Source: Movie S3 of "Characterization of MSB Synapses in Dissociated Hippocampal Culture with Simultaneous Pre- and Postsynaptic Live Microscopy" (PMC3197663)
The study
The authors film synapses in dissociated hippocampal neurons from embryonic day 18.5 rats, to compare dendritic spines contacting multisynaptic boutons (MSBs, one bouton touching several spines) with spines contacting single synaptic boutons (SSBs). Two sets of neurons were transfected separately and plated together: one with GFP, the other with VAMP2-DsRed.

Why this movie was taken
It is the SSB example, for comparison with MSB spines. Green is GFP filling a dendrite and its spines; red is VAMP2-DsRed, a presynaptic vesicle protein marking boutons. Untreated culture, grown 14 to 25 days before imaging. Single panel; the label "SSBs" and the arrows mark the SSB-contacting spines of interest. Each frame is a projection of a confocal z-stack; stacks were taken every hour, and the printed clock runs from 0 h to 15 h. Scale bar 5 µm. The paper's figure showing this segment appears to be Figure 4B, right, although the caption says 5B.

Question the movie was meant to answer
How do the arrowed spines, and the labelled boutons near them, behave over the hours of recording?

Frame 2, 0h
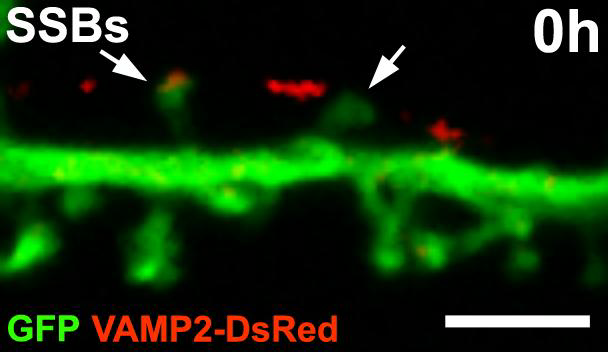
A dendrite of one hippocampal neuron is receiving input from the axon of another. GFP fills the dendrite's cytoplasm, revealing a shaft studded with spines, the small actin-rich protrusions that carry most excitatory synapses. VAMP2 is the vesicle SNARE that drives transmitter release, so VAMP2-DsRed clusters mark vesicle pools, mostly at boutons. The labelled clusters line up roughly parallel to the shaft, probably strung along one axon whose thin stretches between boutons carry too little VAMP2 to be seen.

The left arrowed spine, reaching about 2–3 µm from the shaft, has a VAMP2 cluster capping its head, as expected of a synaptic contact, although light microscopy cannot prove one. The right arrowed spine is fainter and has no clear overlap; an elongated cluster, about 2 µm long, lies beside its head on the side facing the left synapse, so its pairing is less certain. Another cluster sits close to the shaft farther along. Spines on the opposite side mostly lack an obvious labelled partner, but untransfected axons would be invisible. Specks over the shaft may be projection overlap or background rather than boutons.

Hourly imaging will test whether these spines and vesicle clusters persist, move together or separate when a bouton serves only one spine.

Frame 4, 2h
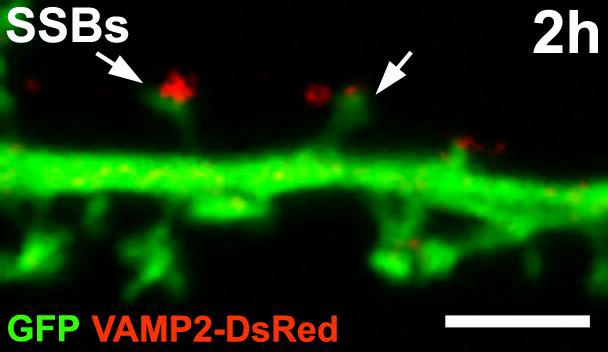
Vesicle pools shift in opposite directions at neighbouring boutons while the spines persist and reshape. The left arrowed spine keeps its contact: its VAMP2-DsRed cluster grows in area about twofold by 1h and threefold by 2h, although the spine head now leans out to one side from under it. A small neighbouring cluster fades over the same two hours, so its vesicles may have joined this bouton, since axons share mobile vesicles between boutons (PMC2908741). Hourly sampling cannot trace that transfer, and focus could add to the brightening.

At the right arrowed spine, the pool shrinks: the elongated cluster becomes compact near the head by 1h, with a faint strand over the tip. By 2h it is a dim cluster of about 0.8 µm beside the head, with a small punctum on the head tip. The pairing looks more plausible, though most of the labelled vesicles have dispersed.

Farther along, the cluster near the shaft also dims, and by 2h the dendrite has a short protrusion reaching it, possibly a new spine, or one previously hidden against the shaft. On the opposite side, one large spine head becomes more finger-like, probably through actin remodelling.

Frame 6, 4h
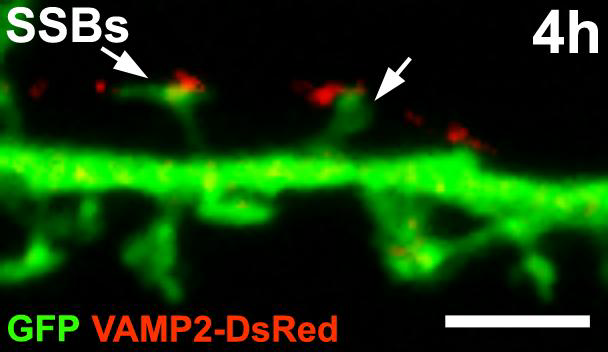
The left arrowed spine is exploring sideways while keeping its bouton. At 3h its head is compact and overlaps deeply with the VAMP2 cluster. By 4h the head has flattened under the cluster and sent out a thin process about 2 µm long, probably driven by actin polymerisation. The process ends within about 0.3 µm of a small VAMP2 punctum that was already faintly visible at 3h, and its tip carries a trace of VAMP2 signal. That is close to the limit of light microscopy, so the spine may be touching or probing a second partner, or the alignment may be chance. Processes from spine heads can reach other presynaptic sites in such cultures after chemically induced potentiation (PMC3656002).

At the right arrowed spine, the pool has partly recovered: a cluster of about 1.5 µm abuts the head at 3h and still does at 4h, with a faint strand over its tip, which strengthens the pairing.

Farther along, the short protrusion has become a broad stub, while the VAMP2 cluster beside it brightens at 3h and dims at 4h. A faint punctum appears between it and the right spine by 4h, perhaps a mobile vesicle packet. A GFP-poor pocket about 1 µm wide opens at the base of the right spine at 3h and is closed at 4h, possibly a transient vacuole or a fold in the dendrite.

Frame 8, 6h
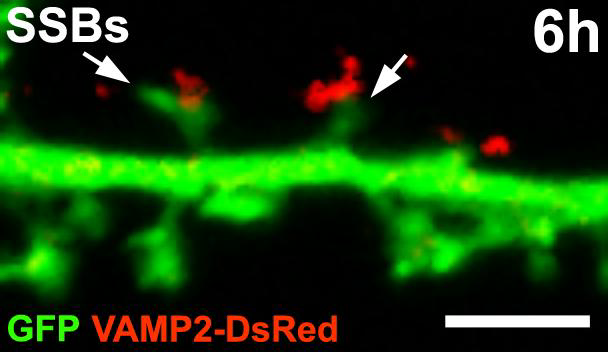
The dendrite keeps both arrowed spines while their heads and the vesicle pools above them are rebuilt hour by hour. The left spine withdraws its thin process by 5h, leaving a compact head under its VAMP2 cluster, and by 6h extends a blunter process of about 1.5 µm to the same side. The nearby punctum is missing at 5h and back at 6h, now about 0.8 µm from the process, so no second partner has been secured. Repeated extension beside a retained bouton fits actin turnover outside a more stable contact zone.

At the right spine, VAMP2 builds up strongly by 5h, to about 2.7 µm across in two masses that meet at the head: one over its tip, the other beside it toward the left synapse. By 6h they form one irregular band with a branch pointing away from the dendrite, while the GFP-filled head looks smaller and dimmer, though focus may contribute. The bouton has probably captured mobile vesicles, and its gain is not matched by spine growth; alternatively, two neighbouring boutons have filled.

Farther along, the cluster by the stub shrinks at 5h. A bright one lies just beyond it at 6h, either relocated or newly delivered.

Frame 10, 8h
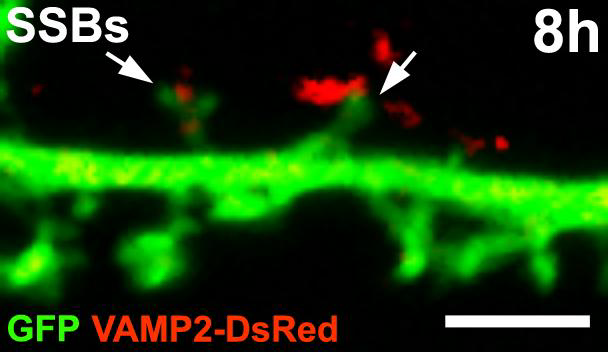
The two arrowed synapses diverge: the left bouton loses vesicles while the right one keeps a large pool. The left spine shortens its side process and forks by 7h, leaving two lobes around a VAMP2 cluster already down to roughly a third of its 6h signal. At 8h the pool is still low: a punctum of about 0.6 µm sits in the cleft, with a faint one on the neck. The head probably still grips the bouton while its vesicles disperse. The spine is dim at 8h, but the right pool stays bright in both hours, so a general loss of focus is unlikely.

At the right spine, the VAMP2 band loses its outer branch by 7h, and a separate bright cluster appears farther out. This could be a split-off packet or one arriving from elsewhere. The band is about 2.5 µm long at 8h and still meets the head, while a fainter cluster appears on the head's other side.

Farther along, VAMP2 concentrates on the stub at 7h, with a string of puncta beyond it, as expected of vesicle packets along an axon. By 8h the stub has shrunk and VAMP2 lies mostly beyond it, so the pairing is looser for now.

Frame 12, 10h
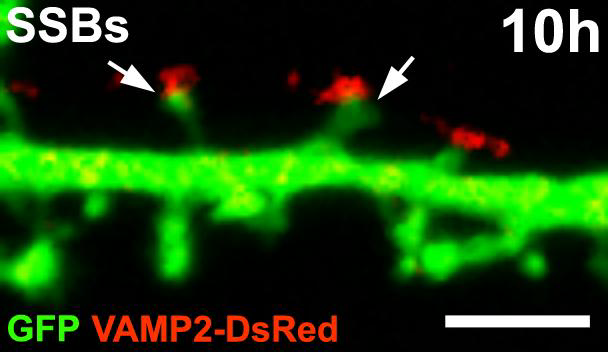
The left bouton regains its vesicle pool, so the loss at 7–8h was a temporary dip, not the start of synapse elimination. By 9h a VAMP2 cluster about 1.4 µm across sits over the head again, and by 10h it caps and overlaps it. The spine meanwhile drops its fork and becomes a single compact head on a thin neck. The contact probably held while mobile vesicles left and returned.

The right bouton keeps its pool at the head tip but condenses from about 2.4 µm at 9h to 1.8 µm at 10h, losing about a third of its signal, with a small punctum beside it by 10h, possibly shed. The spine head under it is fuller and brighter with GFP in both hours than at 8h, so vesicle content and spine size are not changing in step. The outlying clusters seen at 8h are gone by 9h, as expected of mobile packets.

Farther along, the stub regrows by 10h toward a lengthening VAMP2 band, so spine and vesicles come together here again. On the opposite side, a broad spine head narrows into a column, and a VAMP2 cluster obvious beside another spine only at 9h suggests a brief axonal visit.

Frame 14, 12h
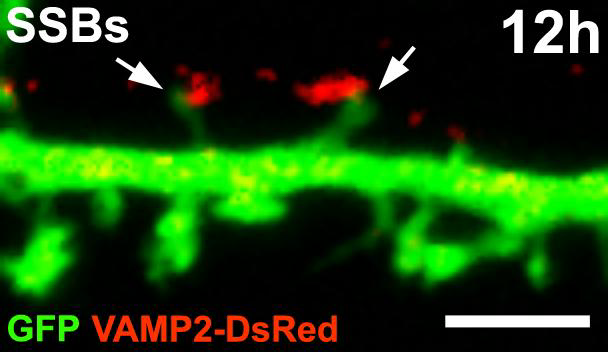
Both arrowed spines keep their boutons, while the contact farther along loses most of its vesicle pool. The left head sits under its VAMP2 cluster at 11h, then leans out beside it by 12h. The cluster is about 1.5 µm wide at 11h and 1.2 µm at 12h, so the spine is probably pivoting around a retained contact whose vesicle content dips a little.

At the right spine, the VAMP2 pool stretches from about 1.8 to 2.6 µm by 11h and stays long at 12h, while the head beneath it becomes smaller. The pool extends toward the left synapse, with one end on the spine head. The small punctum beside it is gone at 11h, so it may have merged with this pool. A punctum lies between the two synapses at 12h, perhaps a mobile packet.

Farther along, the stub lengthens into a slender spine touching VAMP2 at 11h, as the band splits in two. By 12h both pieces are puncta of about 0.5 µm and the spine has shortened, though its tip still nearly meets one. Vesicles have probably dispersed along the axon.

On the opposite side, the dendrite has a faint filopodium-like process nearly 3 µm long at 12h, probably exploratory.

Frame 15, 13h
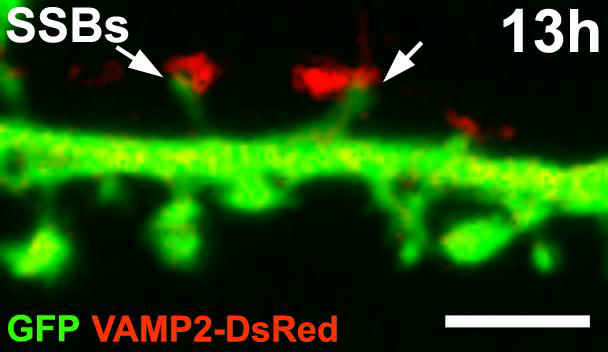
Both arrowed spines still hold their boutons as the axon redistributes vesicles around them. The left head is again capped by its VAMP2 cluster, so the sideways lean at 12h was not a step toward separation. The small punctum between the two synapses is gone, and either bouton may have absorbed it, while faint VAMP2 appears on the left synapse's outer side.

At the right spine, most of the VAMP2 pool still lies beside the head, with a thinner part across the tip. A faint strand rises about 2 µm away from the dendrite, like the branch at 6h, and may be vesicles in a passing stretch of axon.

Both pools look larger, the right one nearly 3 µm long, but signal in the VAMP2 channel over the dendrite shaft nearly doubles in the same hour. The enlargement may therefore come from brighter imaging or display rather than added vesicles.

Farther along, VAMP2 at the shortened stub changes from a punctum to a dim band of about 1 µm, which could be slight refilling or the same brightening.

On the opposite side, the filopodium-like process is no longer visible, which fits brief exploration. Two neighbouring spine heads separate as one slims, probably through actin remodelling.

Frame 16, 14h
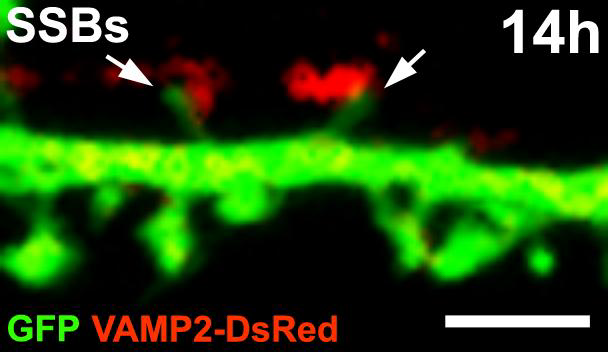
The two arrowed synapses now hold their vesicles differently: the left pool spreads out while the right stays concentrated. At the left spine, the compact VAMP2 cap loosens into a dimmer arc over the head, with an arm running down beside the neck. The total signal barely changes and the head still lies against it, so the bouton has probably changed shape or let vesicles spread without losing contact. Puncta on the side away from the right synapse brighten and could be vesicles leaving or arriving along the axon.

At the right spine, the VAMP2 pool stays about 3 µm long but fills in and shows two lobes, one overlapping the head tip and the other beside it. The faint strand is gone, leaving a dim punctum farther out, as expected of transient cargo.

Farther along, the stub flattens into a low shoulder and its VAMP2 dims and shifts beyond it, so spine and vesicles are loosely paired again.

On the opposite side, two spine heads nearly meet, with faint VAMP2-DsRed between them; this is too weak to call a shared bouton. Another spine sends a thin, faint process away from the shaft, probably exploratory.

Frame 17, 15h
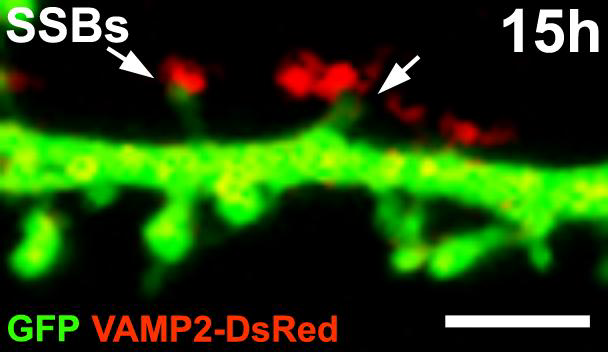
Both arrowed spines end the 15 h recording still paired with a vesicle pool, although their shapes and vesicle content kept changing. The left bouton gathers its vesicles again: the loose arc and the arm beside the neck are replaced by a compact VAMP2 cap about 1.5 µm wide on the head. Most puncta on its outer side are gone, so some may have rejoined it, and the spreading at 14h was not the start of loss.

At the right spine, the VAMP2 pool stays about 3 µm long and the notch between its two lobes deepens, with only one lobe on the small head. The other may be a neighbouring bouton or vesicle reserve.

Farther along, the stub has almost flattened into the shaft, yet VAMP2 brightens beside it and a new fragment appears toward the right spine. Vesicles can therefore gather here without a visible spine, perhaps in transit or at a shaft contact.

On the opposite side, the faint process seen on one spine at 14h is now a thicker, blunt finger, so that head is still extending or holding its protrusion rather than withdrawing it within the hour.

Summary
Axons of one neuron population contact GFP-filled spines of another, and VAMP2-DsRed marks vesicle pools that can persist, disperse or move along the axon. The left arrowed spine had a VAMP2 cluster on its head at 0h. It sent a thin side process out by 4h, withdrew it by 5h, extended a blunter one at 6h, and forked at 7h. Its vesicle pool fell to about a third at 7h, was a punctum at 8h, recovered by 9h, spread at 14h and was compact again at 15h. The right spine's pairing was uncertain at 0h, but a cluster abutted its head by 3h. This pool rose and fell without a steady trend: about 2 µm long at 0h, nearly lost at 2h, about 2.7 µm at 5h, 1.8 µm at 10h, and about 2.5–3 µm from 11h. The spine head was fullest at 9–11h and smaller afterwards. Farther along, a stub grew and shrank beside a fluctuating pool, nearly vanishing by 15h. Actin turnover probably reshaped the spines, while exchange of mobile vesicles probably changed the pools. Late gains need caution: signal in the VAMP2 channel over the shaft nearly doubles at 13h, and bouton signal across the companion wide-field movie of this study rises gradually to about twice its starting level.

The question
The movie answers the question partly. Both arrowed spines persisted for 15 h, and their heads kept changing shape. The left spine retained a VAMP2 cluster in every frame, although weakly at 7–8h; the 0h, 4h, 10h and 15h frames show it changing form beside this cluster. The right spine had no clear overlap at 0h, but VAMP2 lay at its head from 3h to 15h, with much of the pool usually beside the head rather than on it. Persistence of the pairing therefore coexisted with mobile spine heads and variable vesicle content. Hourly sampling misses brief separations, and projections cannot prove synaptic contact. Two spines cannot show whether SSB spines behave differently from MSB spines.

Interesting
1. The left bouton's pool stayed low at 7h and 8h and recovered by 9h while the spine persisted. Vesicle content may therefore fluctuate without synapse loss, as expected if mobile vesicles are shared between boutons (PMC2908741). Confidence is fairly good, because the low signal spans two stacks in which the right pool stayed bright. Minute-scale imaging with photoactivatable VAMP2 and an active-zone marker could separate vesicle exchange from bouton loss.

2. The left head extended side processes at 4h and 6h toward a small VAMP2 punctum. The first came within about 0.3 µm, too close for light microscopy to tell contact from near miss; the second stopped about 0.8 µm short. The spine may sample a second partner while keeping the first. In similar cultures after chemical potentiation, spine-head processes can end on presynaptic boutons (PMC3656002). The extensions are clear, but their targeting is a guess. Faster imaging with an actin reporter, a whole-axon label and randomised punctum positions could test it.

3. The right pool was often in two parts, clearly at 2h, 5h, 14h and 15h, with one part on the head and the other beside it. The second part may be a reserve, a neighbouring bouton or a contact with an unlabelled dendrite, which would make this an unrecognised MSB. Confidence is good in the recurring two-part form, but low in its cause. Correlative electron microscopy, or Bassoon and PSD-95 staining, could distinguish these.

